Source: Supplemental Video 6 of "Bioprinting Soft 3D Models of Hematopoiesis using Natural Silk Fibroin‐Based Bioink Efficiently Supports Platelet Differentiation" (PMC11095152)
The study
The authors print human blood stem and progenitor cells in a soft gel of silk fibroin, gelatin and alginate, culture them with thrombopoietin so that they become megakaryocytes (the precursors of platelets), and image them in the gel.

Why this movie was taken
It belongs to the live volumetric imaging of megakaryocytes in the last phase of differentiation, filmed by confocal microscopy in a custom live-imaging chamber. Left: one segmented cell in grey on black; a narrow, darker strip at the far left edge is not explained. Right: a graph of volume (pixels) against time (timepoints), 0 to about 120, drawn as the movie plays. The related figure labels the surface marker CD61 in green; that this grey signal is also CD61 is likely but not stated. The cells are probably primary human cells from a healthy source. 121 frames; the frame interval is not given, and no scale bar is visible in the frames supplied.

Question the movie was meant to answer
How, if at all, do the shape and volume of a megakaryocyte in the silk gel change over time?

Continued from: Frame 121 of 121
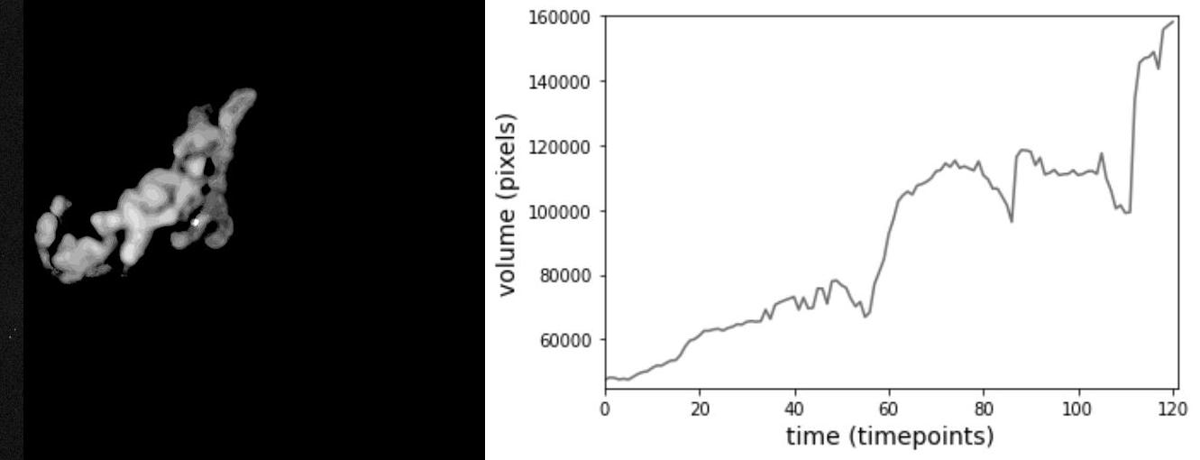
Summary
A megakaryocyte makes platelets by spending a reserve of internal membrane on proplatelets, which in other work are pushed out by sliding microtubules, branched by actin and restrained by actomyosin. Here, one lobed, polarised cell, probably outlined by CD61, remodelled from compact to bipolar and branched while its body stayed nearly in place. It extended a blunt finger by frame 16, budded a second process by frame 31 and raised another from the opposite pole by frames 36–41. It withdrew a two-lobed foot at frames 51–53, then elongated and branched strongly at both poles during frames 55–66. One branched end moved outward until frame 78. That pole appeared to retract by frame 87, but its sudden reappearance at frame 88, partly in the same place, suggests branches had dropped out of the segmentation. An isolated oval then came and went between frames 88 and 106 without changing place, so it too was probably a lasting object counted intermittently. The form was largely stable by frame 103. A large arbor joined in one step at frame 113, and by frame 121 the outline was a bipolar network. Platelet release was never shown.

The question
The movie answers partly. Shape clearly changes: the compact cell of frame 1 has thick processes at both poles by frame 46 and a constricted, branched form by frame 78, with reversible outgrowth at frames 51–60. Measured volume rises from about 48,000 to 158,000 pixels, or 3.3-fold, but not steadily. The gradual climb to about 70,000 pixels by frames 42–45 accompanies visible growth and is the most credible expansion; the jagged steps of 3,000–5,000 around it follow changes in background level. The rise to about 115,000 by timepoint 74 also follows branching and is recorded at the same background level as the start, though thin processes may inflate it. The one-step jumps at frames 88 and 113 are probably segmentation changes. True final volume, and any effect of the silk gel, remain undetermined.

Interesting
1. The processes extend while the body does not visibly shrink (frames 16–78). Reserve membrane could supply surface, and water uptake volume. In mouse marrow, large protrusions lack microtubule bundles and extend as internal membrane fuses with the surface (PMC6211653), so the thick early processes here could work that way. Confidence is moderate for the observation, low for the cause. Test: a cytoplasmic volume dye with membrane and tubulin labels, fixed thresholds, and osmotic or aquaporin perturbation.

2. Outgrowth is reversible and local: one pole loses its foot at frames 51–53, then branches again by frame 66, while the opposite process persists. Local actomyosin tension might reset extension sites, since contractile force is thought to oppose proplatelet protrusion (PMC6406210). Confidence is fairly high for the remodelling, low for the mechanism. Test: live tubulin and actin reporters, with myosin II inhibition or microtubule depolymerisation.

3. Swellings on narrow necks persist at the far end from frame 89, with constrictions sharpening by frame 121. They could be maturing proplatelet ends, or gel pores might shape them. Confidence is moderate that they are attached, low that they are proplatelets. Test: β1-tubulin and granule labelling, gels of different pore size or stiffness, and longer tracking for release.

